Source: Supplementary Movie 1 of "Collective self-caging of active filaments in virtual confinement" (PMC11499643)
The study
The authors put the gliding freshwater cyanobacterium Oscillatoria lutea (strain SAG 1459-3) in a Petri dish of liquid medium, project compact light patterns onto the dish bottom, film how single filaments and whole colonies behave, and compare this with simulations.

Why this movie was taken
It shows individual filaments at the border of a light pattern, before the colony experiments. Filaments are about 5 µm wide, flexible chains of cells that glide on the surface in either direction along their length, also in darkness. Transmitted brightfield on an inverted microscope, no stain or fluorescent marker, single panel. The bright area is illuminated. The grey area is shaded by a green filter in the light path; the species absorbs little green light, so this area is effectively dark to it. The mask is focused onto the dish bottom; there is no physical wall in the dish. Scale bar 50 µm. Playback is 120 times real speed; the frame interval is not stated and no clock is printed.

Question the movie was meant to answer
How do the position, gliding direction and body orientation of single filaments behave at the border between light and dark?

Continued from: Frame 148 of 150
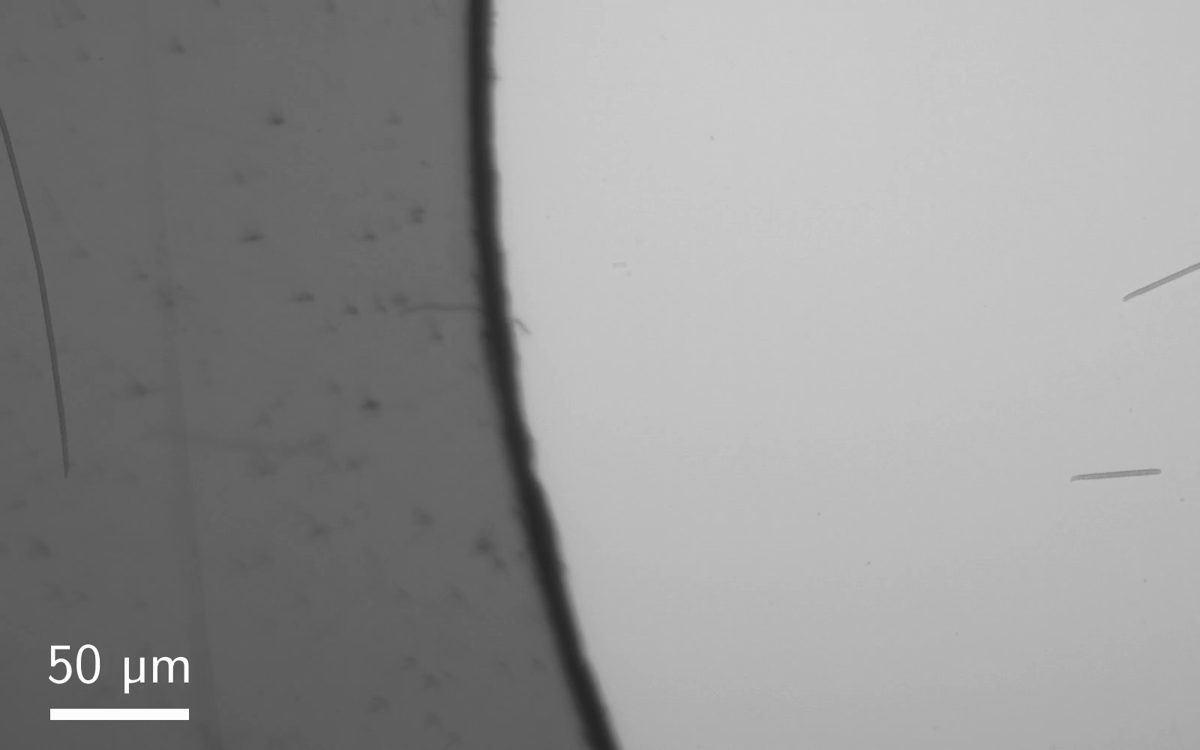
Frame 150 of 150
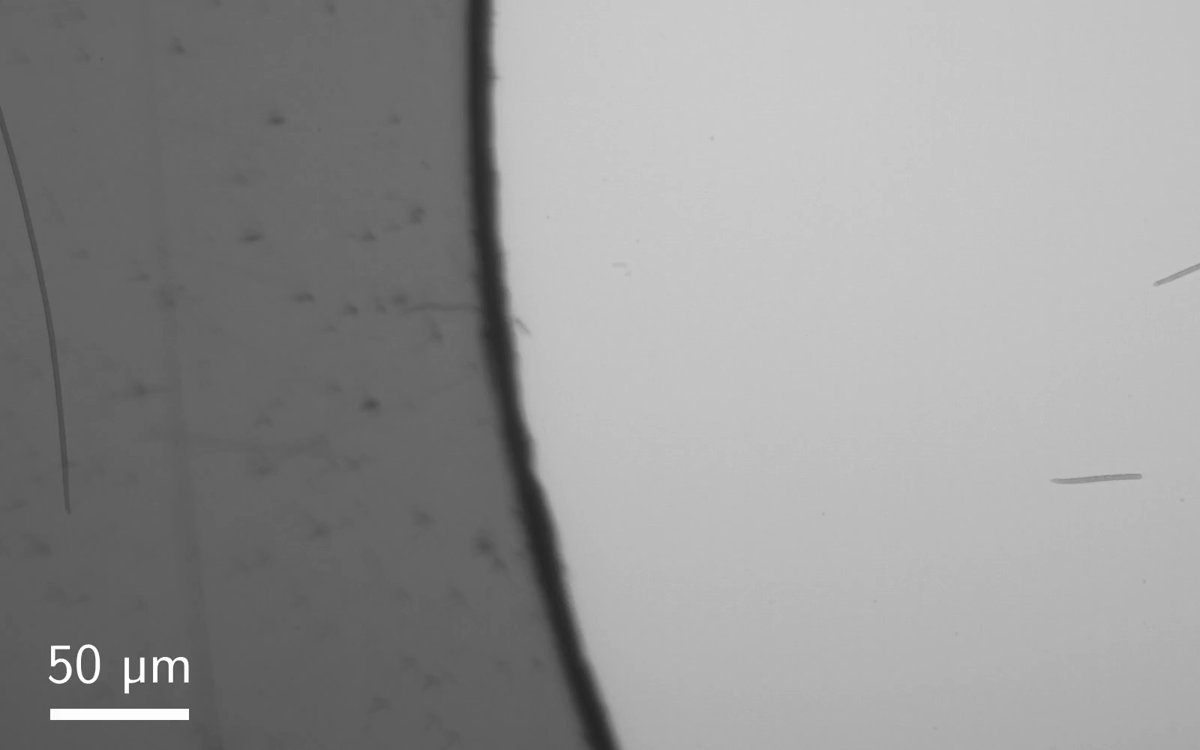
The chains change nothing in these last two frames: each keeps its direction and pace, as expected if polarity is stored until something triggers a switch. The third filament glides another 13 µm through the dark, reaching about 21 frames without reversing, and the second withdraws a further 12 µm into light. The short fourth chain gains about 7 µm, still some 185 µm from the border and so untested there. Its body tilts a few degrees and back while its leading tip changes curvature, so axial rotation of a slightly bent chain may explain part of the pivoting noted earlier.

Across the movie, both filaments seen crossing into the dark reversed after a variable delay and returned to light without turning their bodies, and none visibly steered at the border. This supports a scotophobic reversal triggered by light loss. The sensor, and the signal that coordinates the cells, remain unseen.

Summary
*Oscillatoria lutea* filaments are chains of photosynthetic cells that glide along their long axis, with either end able to lead. The first filament, about 260 µm long, glides through light, reaches the border near frame 30 and enters without hesitation. It slows clearly from about frame 49, falls to half speed by frames 54–55, partly recovers, then stops and turns back at about frame 62 with roughly 60% of its body shaded; it clears the dark at frames 89–90. The second, about 210 µm long, reaches the edge at frame 86, slows from about frame 94, reverses at frames 98–99 with about a third shaded, and is out by frames 110–111. Both regain their inbound speed and keep the new direction while in view, so polarity outlasts the stimulus. A third filament glides in the dark from about frame 129 to 150 without reversing; a short fourth never reaches the border. A drop in light at the leading part probably triggers the switch, since re-illumination of the other end does not. In the related *Phormidium lacuna*, switching the light off likewise reversed more filaments than switching it on (PMC13383048). Sensor, motor and coordinating signal remain unseen.

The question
The movie answers this partly. Position: both filaments cross the border, penetrate about 150 µm and 70 µm, then return wholly to light (frames 30–90 and 86–111). Direction: each reverses once, after a delay, by exchanging leading and trailing ends (frames 62–69 and 98–104). Orientation: neither body turns around or visibly steers at the border; each leaves through its entry point, although farther into the light the new fronts depart from the inbound tracks, by about 20 µm and 15 µm before leaving view. These behaviours are clear for two filaments. A light-triggered, scotophobic reversal is likely, but two events give neither a reliable reversal probability nor the spontaneous rate, and weak steering cannot be excluded.

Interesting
All four filaments bend their paths clockwise as viewed: the first two inbound and outbound (frames 59, 86, 121), the third in darkness and the short fourth in light (frame 150). Their bent tips also swing in a regular rhythm that slows when the first chain slows. One axial turn per roughly 10 µm travelled fits at both speeds, though at full speed the frames undersample it. Rotation of fixed handedness against the surface could cause the turning. In *Lyngbya lagerheimii*, rotating filaments turn right on drying agar but stay straight under water (PMC12956854), so submerged turning here would need another explanation. Confidence is fairly high for the pattern and rotation, low for the link. Curvature could be measured in many filaments in uniform light, with faster imaging or attached beads.

The two filaments reverse about 32 and 13 frames after entry, at different shaded lengths and fractions. Chains may differ in sensitivity, or switching may be random. The first chain's partial recovery before it reversed suggests a contest between cells, but this is a guess. The difference is clear, its cause unknown. Repeated crossings by the same filaments, and sudden whole-body dimming, would separate these.

Both ends slow and reverse together without strong buckling, suggesting a signal that spans the chain, although mechanical coupling could also align the ends. In *Fluctiforma draycotensis*, cells stay mostly coordinated through a reversal (PMC12286601). Confidence is moderate. Shading one end while imaging faster and tracking slime or surface beads along the chain would show whether switching spreads.

